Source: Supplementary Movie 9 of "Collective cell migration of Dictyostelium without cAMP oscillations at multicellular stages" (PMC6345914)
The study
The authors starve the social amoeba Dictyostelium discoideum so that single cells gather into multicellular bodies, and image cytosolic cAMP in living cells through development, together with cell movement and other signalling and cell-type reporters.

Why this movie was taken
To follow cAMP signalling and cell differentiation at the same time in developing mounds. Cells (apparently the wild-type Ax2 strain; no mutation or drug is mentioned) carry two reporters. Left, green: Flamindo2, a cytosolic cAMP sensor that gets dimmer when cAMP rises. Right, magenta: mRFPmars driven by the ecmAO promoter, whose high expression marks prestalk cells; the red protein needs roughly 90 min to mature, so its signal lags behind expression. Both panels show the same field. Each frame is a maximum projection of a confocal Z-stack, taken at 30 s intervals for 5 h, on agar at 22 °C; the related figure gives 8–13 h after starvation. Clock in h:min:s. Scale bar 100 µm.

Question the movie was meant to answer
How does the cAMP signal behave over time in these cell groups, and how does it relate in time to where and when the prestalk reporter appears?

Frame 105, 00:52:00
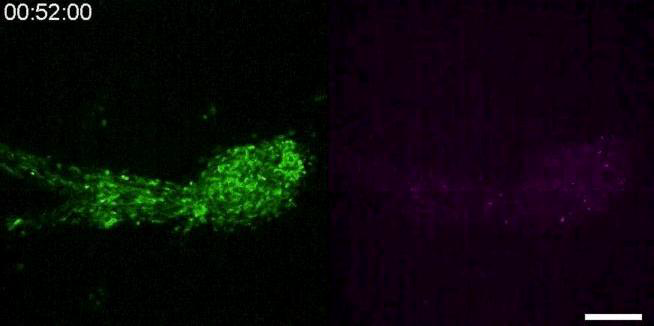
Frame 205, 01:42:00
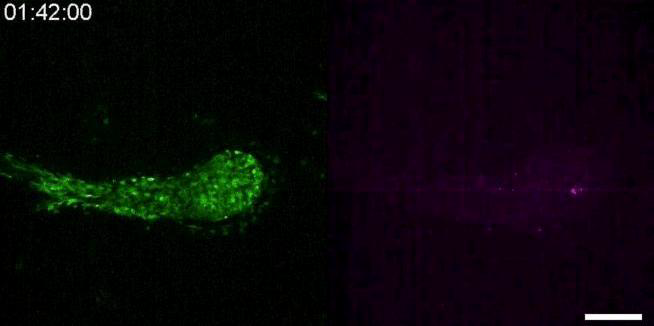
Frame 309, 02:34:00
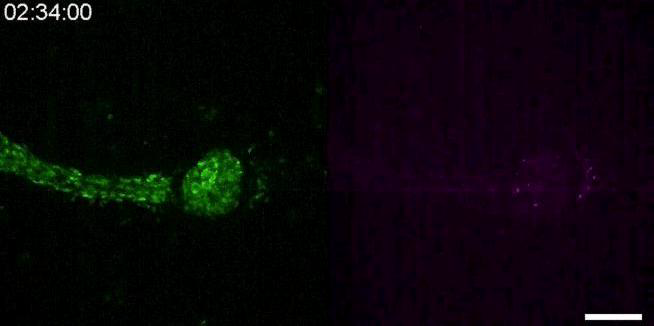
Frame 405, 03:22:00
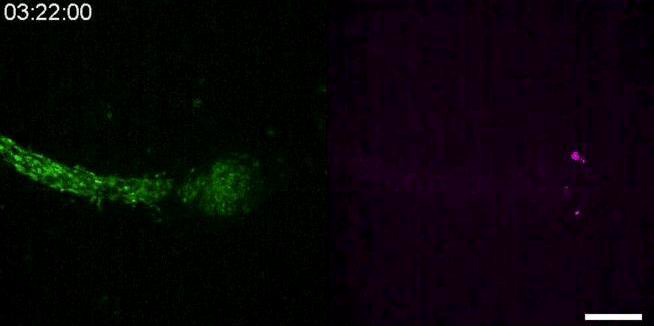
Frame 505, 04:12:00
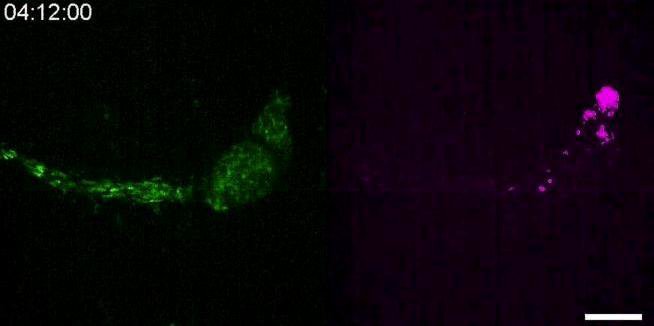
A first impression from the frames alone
Mound and stream run at different periods, as if the stream has its own pacemaker. The earlier notes report that from about 02:20 to 03:08 the mound pulses in near unison about every 5 min, while outward bands in the stream recur about every 4 min. In a relay driven only by the mound, the stream should share the mound's period or skip beats, not run faster. Inference: the stream may be paced by cells at its mound end or in the hidden join, so relay may have decoupled when the dark gap appeared (about 02:26). The mound's swing is only a few percent and few cycles are available, so the difference could be estimation error.

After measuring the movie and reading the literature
Stream outpaces mound only while mound is disordered
In one slime-mould mound, cAMP pulses averaged over the mound came more slowly than in the attached stream for about half an hour, but then the mound was out of step with itself, most of its measurable patches beat near the stream's period, and mound and adjoining stream afterwards pulsed together across the dark gap, so a separate stream pacemaker is not shown.

A Dictyostelium mound normally drives its inflowing stream: each cAMP wave starts in the mound and is relayed outward, so both should share a period. The first reader saw the mound beat every 5 minutes and the stream every 4, and suggested that the stream gained its own pacemaker when a dark gap opened.

What was not established comes first. This is one mound-stream pair; nothing was cut or stimulated, so cause is untested. My own preferred link, that the mound's lower flank drives the stream while the rhythm is disordered, was not significant (p=0.09-0.29).

The pooled numbers are right: from 02:20 to 03:08 the mound average fits 5.05 min and the stream 3.9-4.1 min, without overlap. But two states are joined.

Until about 02:00 a wave rotates in the mound while bands run outward along the stream. At 01:24-01:54, 26 of 28 mound tiles are periodic, all below 4.4 min. The rotation then fails. During 02:18-02:48 only 9 of 22 mound tiles have a significant period, and 7 of those 9 lie at 3.95-4.20 min, near the stream's 3.95; two read about 5.2. The whole-mound mean of 5.15 min therefore pools regions out of step. Some slip is nevertheless real: the near stream makes 10 beats while the upper mound makes 9 and the centre 8.

From about 02:50, 19 of 21 mound tiles are periodic, median 4.75 min. The adjoining stream beats at 4.60 min with correlation 0.91 and no lag, for four beats, with the gap still open. This is the 1:1 relation the reader named as a refutation. It reaches only the near stream; farther out the bands arrive with a delay that shrinks beat by beat. Disorder also began at about 02:13-02:17, before the gap at about 02:26-02:34. So the gap did not start the slip and does not prevent locking.

After 03:16 outward stream waves of about 3.6-4.3 min continue while the mound rhythm is weak. The paper reports that kind of state in Fig 1e and Movie 3. It also reports rotating loose-mound waves and a tight-mound period of 4.70 min, and shows faster stream than tight-mound cells as separate samples. Fig 6b plots only the mound. Complex rhythm changes at this transition are described in PMC6478855. What remains is the slip and relocking of one mound with its own stream, not repeated in the other three movies opened.

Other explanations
(a) Stream or join pacemaker, uncoupled by the gap. For: averaged columns at t=120-134 fire earliest at x142-178; beat slip at t=133-170; after t=196 stream waves of about 3.6-4.3 min run outward while mound rhythm is weak. Against: 2D maps show the lower mound flank earlier than the near stream at t=118-160 (filtered phase only); disorder precedes the gap; 4 of 4 beats relocked at t=170-188 with the gap open. About 20% that such cells paced part of t=138-168; below 5% as 'decoupled by the gap to 03:08'.
(b) Pure estimation error. Against: CIs do not overlap. Below 5%.
(c) A truly slower mound core missing beats. For: centre 5.22 min; 2 of 9 periodic tiles 5.20-5.25. Against: few tiles; maximum projection mixes depths. About 30%; compatible with the best explanation.
(d) Common-mode illumination, focus or motion causing the relock. For: zero lag; mound area partly periodic (R2 0.54, t=160-189). Against: zero-lag correlation of the mound with background 0.30, red channel 0.02, far stream 0.13. About 5%.
(e) A centre beyond the field. Against: stream waves run outward from the mound end. Below 5%.

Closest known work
Nearest: PMC6345914 (source, opened). Same mound; rotating-to-tight-mound change with longer period; faster stream than tight-mound cells as separate samples (Fig 3, Supp Fig 5); stream waves beside a quiet body. Left as new: simultaneous mound and attached-stream timing in one pair, with a slip of one to two beats and then relocking across the gap.
PMC6478855 (opened in passages): FRET cAMP waves run outward through streams; 'rather complex changes in signalling dynamics' at the stream-to-mound transition; wild type about 4 min; slow/fast switching and wave packets in tgrB1-/tgrC1- streams. No mound-stream slip and relock found in passages read.
PMC10027319 (opened in passages): spiral circulation at the centre sets outgoing frequency, at earlier aggregation.
PMC6408547 (abstract only): model of spontaneous centres with density-dependent frequency.
Siegert and Weijer 1995, spiral and concentric mound waves: citation only, not opened.

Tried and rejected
Went against my reading: flank-to-stream correlation not significant (p=0.09-0.29); upper mound not phase-locked (p=0.29) and one beat short; centre and 2 of 9 tiles about 5.2 min; flank period CI 3.77-6.53. Beat counts rest on a 2.9-7 min band-pass in which noise also gives beats of about 4 min, so they are weak alone.
Dropped: one sinusoid over t=140-189 (two regimes); unwrapped cycle counts 9.6 against 11.8 (inflated by dislocations); mound top/bottom halves (phase jumps); a far-stream pacemaker at t=172-188 (1:1 with falling delay). A possible extra far-stream beat at t=136-139 is low in amplitude and left open. Movie 4 is limited by saturation. The 30-s frames of the main movie were not available.

